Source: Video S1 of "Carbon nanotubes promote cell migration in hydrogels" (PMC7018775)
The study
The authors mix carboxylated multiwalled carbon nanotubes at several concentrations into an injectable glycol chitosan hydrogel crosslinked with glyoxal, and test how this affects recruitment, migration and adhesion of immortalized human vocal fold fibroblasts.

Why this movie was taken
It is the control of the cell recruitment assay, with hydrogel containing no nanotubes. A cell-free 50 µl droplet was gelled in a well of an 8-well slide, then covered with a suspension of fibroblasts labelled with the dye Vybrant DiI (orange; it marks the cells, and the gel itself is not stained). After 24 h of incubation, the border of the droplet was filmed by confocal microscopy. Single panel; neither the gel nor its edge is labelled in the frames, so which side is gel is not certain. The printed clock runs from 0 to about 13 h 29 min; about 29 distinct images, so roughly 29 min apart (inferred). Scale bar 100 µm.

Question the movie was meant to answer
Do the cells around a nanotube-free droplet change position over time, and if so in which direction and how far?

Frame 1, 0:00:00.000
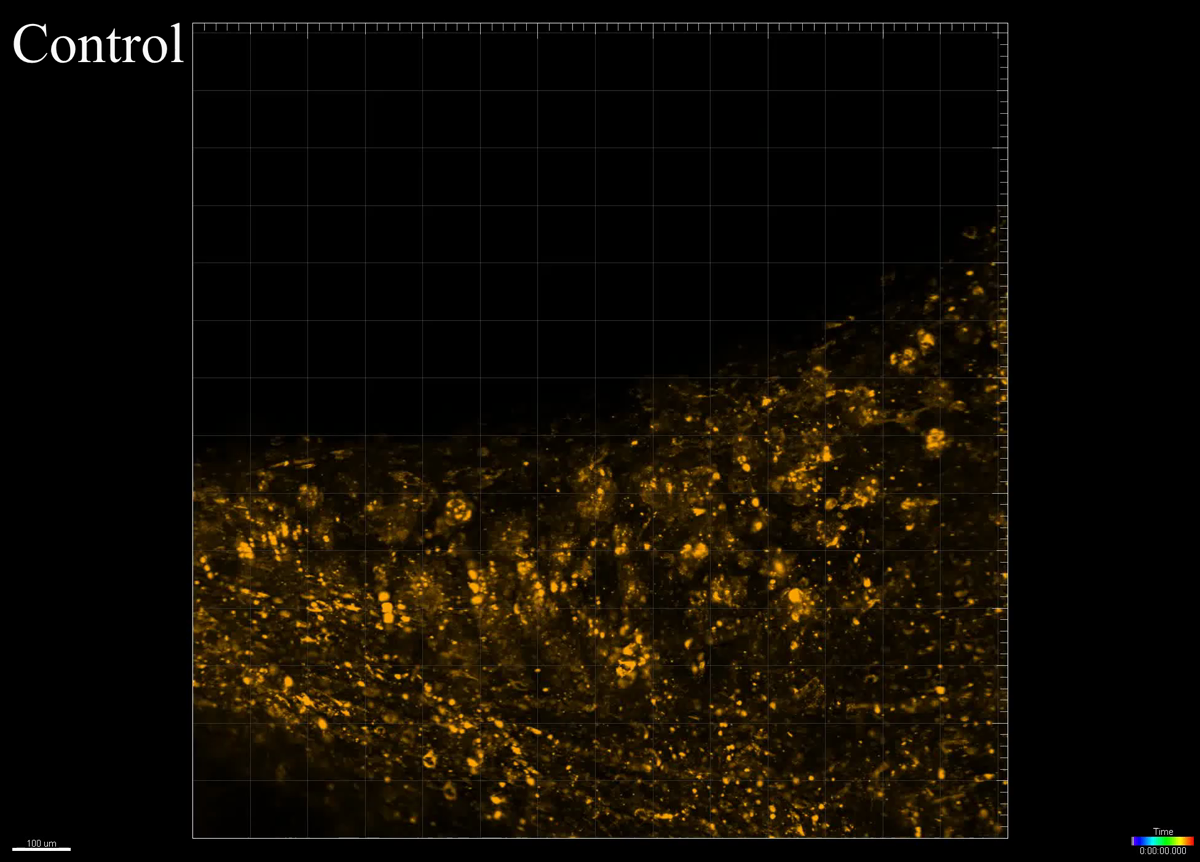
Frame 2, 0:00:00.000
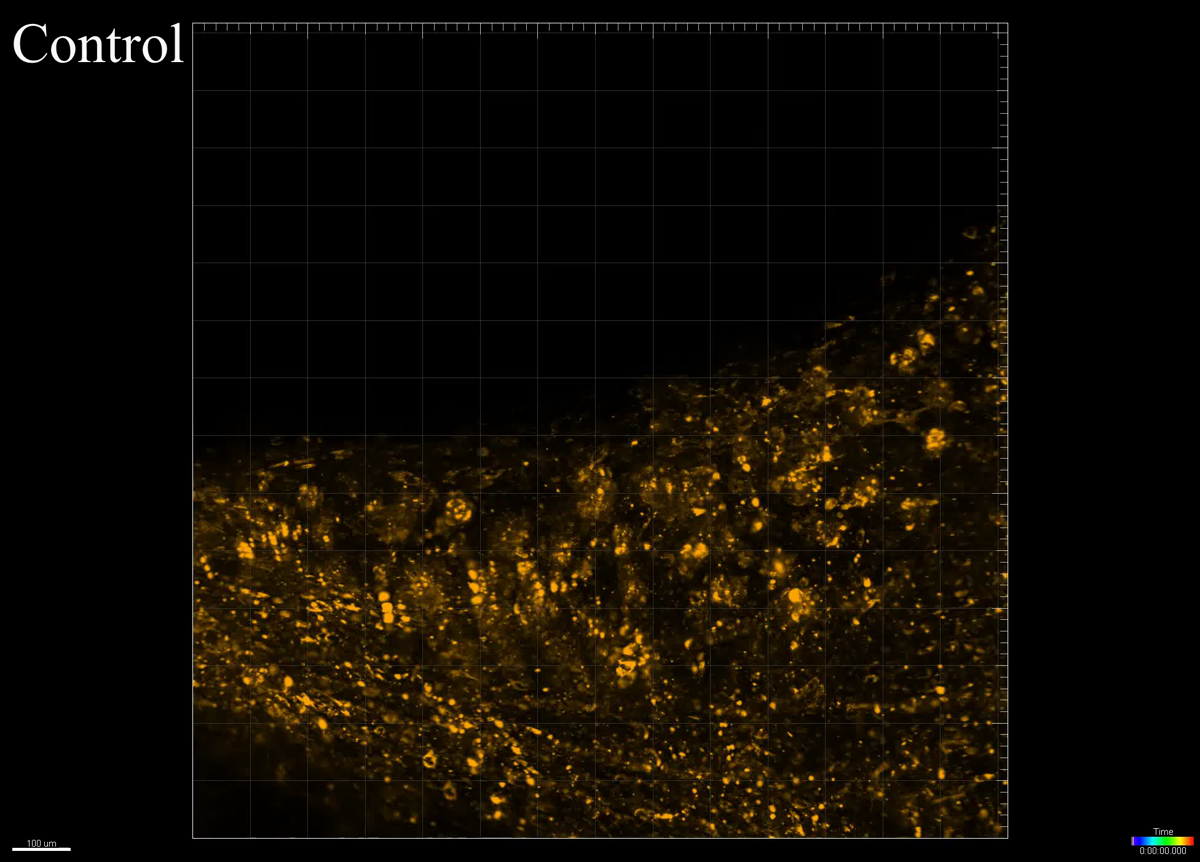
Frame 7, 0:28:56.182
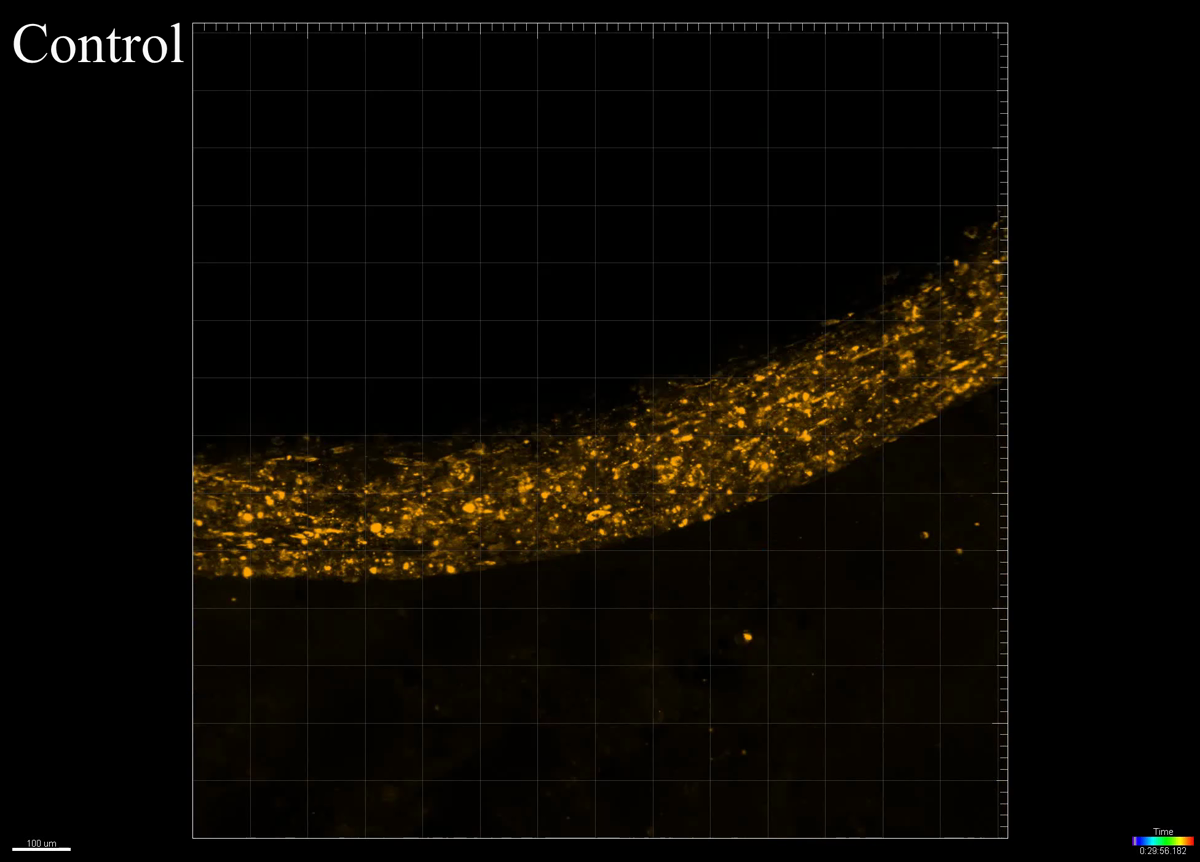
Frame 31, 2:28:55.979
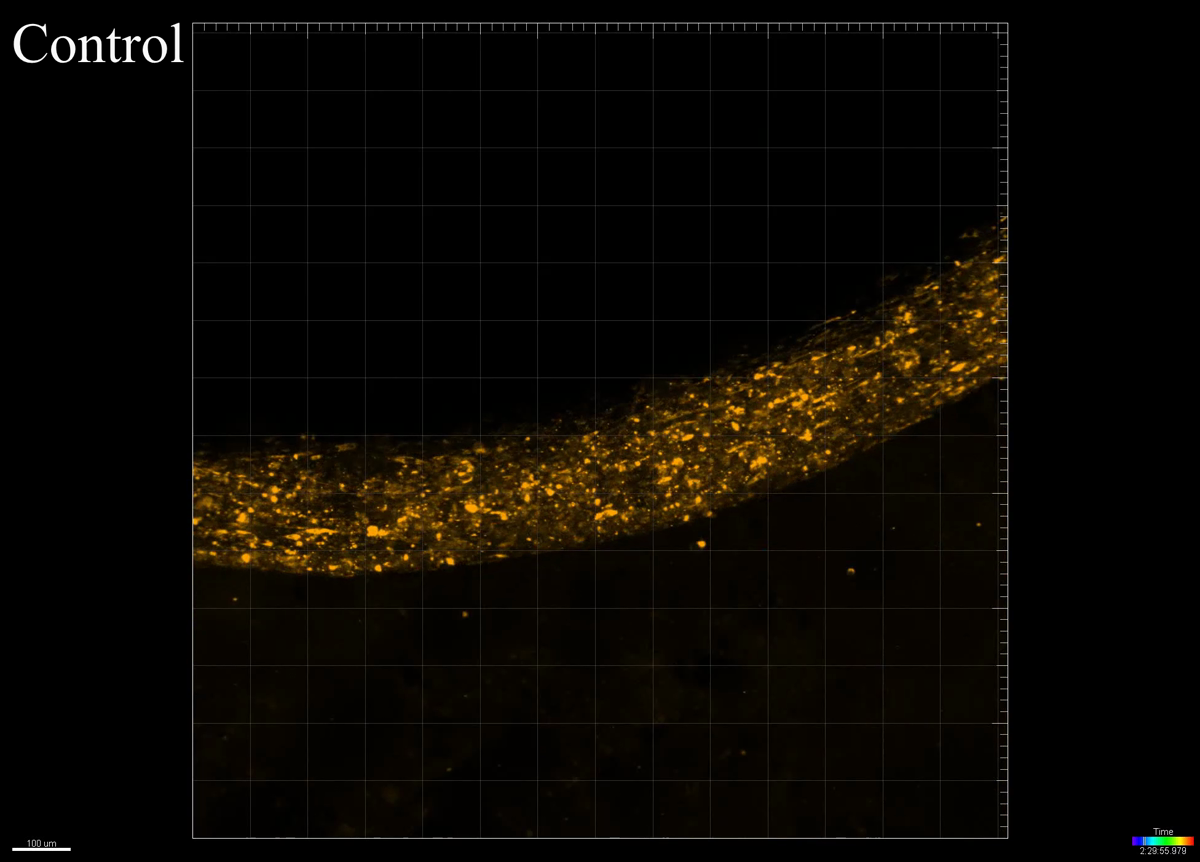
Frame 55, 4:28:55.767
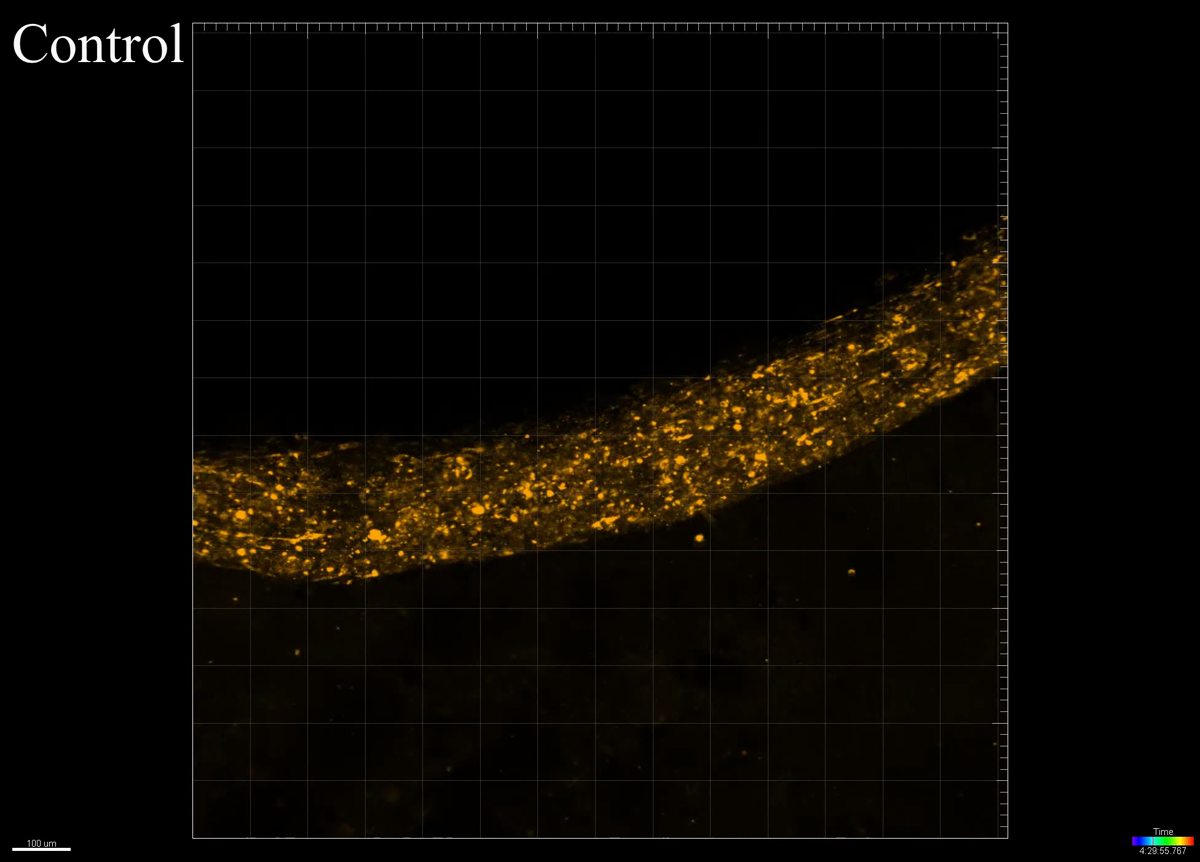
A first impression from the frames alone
The dense fibroblast field becomes a narrow band within one interval while its outer border holds. Seen: at 0:00 labelled cells cover most of the field on one side of the border. At about 0:29 nearly all signal lies in a band roughly 200–230 µm wide, the outer border has barely moved and the new inner edge is smooth. At least several hundred µm are cleared, far beyond fibroblast crawling in half an hour. The earlier notes record the same clearing in the nanotube wells over the same interval, which points to a shared trigger such as handling, temperature or medium flow at the start of filming. Inference: a cohesive sheet under prestress lost its adhesion to the substrate and recoiled toward a better anchored strip. If so, the assay's starting geometry is set by a mechanical failure and not by recruitment. Loss of loose cells or a focus change could contribute.

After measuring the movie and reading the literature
Cell layer snaps back to the gel edge
In the first half hour of filming, in all four wells, the layer of fibroblasts around the gel droplet was drawn back together toward the gel, clearing hundreds of micrometres of floor, while its edge at the gel barely moved; this looks like a connected sheet shrinking and not cells crawling in one by one.

What cannot be tested comes first: why the layer moved. There are no z-stacks, no transmitted light, no force or adhesion measurement, and nothing between 0 and 29 minutes. What follows separates the motion, which is seen, from its cause, which is inferred.

The observation is real. In the control, labelled fibroblasts cover nearly everything on one side of a curved border at 0:00; at the next time point they form a dense band. The far margin goes from at least 720 um to 263 um from the border and then hardly changes for 13 hours. Scale and grid are unchanged, and no later step is comparable.

The same happens in the three nanotube wells, so in 4 of 4 movies: bright cells 600-700 um from the border vanish and the remaining tissue becomes brighter. In 4 of 4, patches at the border stay nearly still and those farther out have moved toward the gel with little sideways error: 48 of 86 patches in the control, 215 of 277, 100 of 237 and 58 of 216 in CNT250, 500 and 750, against 3-22 in mirrored or shifted images. The cells were drawn in together.

Some measurements are less friendly. The control lost about a third of its signal, so some cells may have been lost there. Signal rises clearly in only two wells. The control can be followed only to about 100 um, and the others to about 250-350 um. Correlation with distance is not decisive, since sparse null matches also correlate.

The best reading is that a tensed, connected layer let go of the uncoated plastic and shrank toward its anchor at the gel. Four wells failing in the same interval suggests handling or the start of imaging, but that is inference.

I also tested whether the later drift is leftover shrinkage. In CNT250, the paper's best recruiter, it looks so: movement grows from about 10 um near the gel to 108 um at the inner margin. CNT500 is weak, CNT750 mixed, and the control re-spreads outward. It is therefore a possibility for one well, not a rule.

The paper pictures before and after in Fig. 1b without mentioning detachment and explains the movement as migration; its displacement curve, 5-13 um in the first hours, leaves the collapse out.

Such behaviour is known: dense fibroblast sheets peel in 5-25 minutes (PMC13274700) and released human sheets shrink within about half an hour (PMC3724772). What is left as new is the setting, mainly as a caution about this assay.

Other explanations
Loose cells washed off by flow: does not drag the remaining cells toward the gel or densify them; disfavoured in 4 of 4 wells by checks. But the control lost about 35% of signal, so partial loss there is not excluded. As main cause 0.05.
Focus or depth change: cannot give displacement that grows with distance at near-zero sideways error. 0.03.
Stage shift or splice: border patches stay within 0-12 um in 4 of 4 while distant ones move. 0.02.
Individual crawling to the gel (authors' reading): at least 460 um in 29 min is about 950 um/h, against at most about 14 um/h in Fig. 1d. 0.02.
Gel swelling or shrinkage dragging the layer: gel-side border moved only 0-12 um. 0.03.
Trigger (handling, cooling, laser start, spontaneous): cannot be told apart. Four of four in the same interval suggests a shared trigger; inference only.

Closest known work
Nearest, opened: PMC13274700 (Adv Mater 2026). Dense NIH-3T3 sheets on PDMS peel spontaneously from the edges, or after shaking or a medium change; peeling takes 5-25 min, the sheet shrinks strongly, and pinned points stall it. Same: time scale, shrinkage, few cells left behind, pinning. Differs: cell line, PDMS, deliberate cutting, no gel anchor.
Also opened: PMC3724772 (PLoS One 2013). Human fibroblast sheets released from thermoresponsive dishes contract to 4.9% of original area; contraction almost stopped by about 30 min. Differs: deliberate release, free-floating.
Abstract only: PMC4859842, PMC8482237.
Left as new: only the setting, a gel-droplet recruitment assay in which the gel rim is the anchor and the collapse sets the starting geometry. Searches in checks found no report of that.

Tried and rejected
General claim that the later drift is residual shrinkage: tested in a check, fits CNT250 only, opposite in the control; narrowed.
Blob chains perpendicular to the border in control frame 1, possibly one cell caught repeatedly during a moving z-scan: two autocorrelation tests did not separate it from other images; a lead only.
Widths in checks spoiled by islands and stray spots; contour straightening distorted CNT borders; replaced by a quadratic border fit. CNT250 margins before about frame 31 in a check are too low because of gaps in sparse tissue and are not used; spot occupancy replaced them.
One script returned nothing. Looser matching had null rates too high to trust, so neighbour agreement, two nulls and a sideways limit were added.

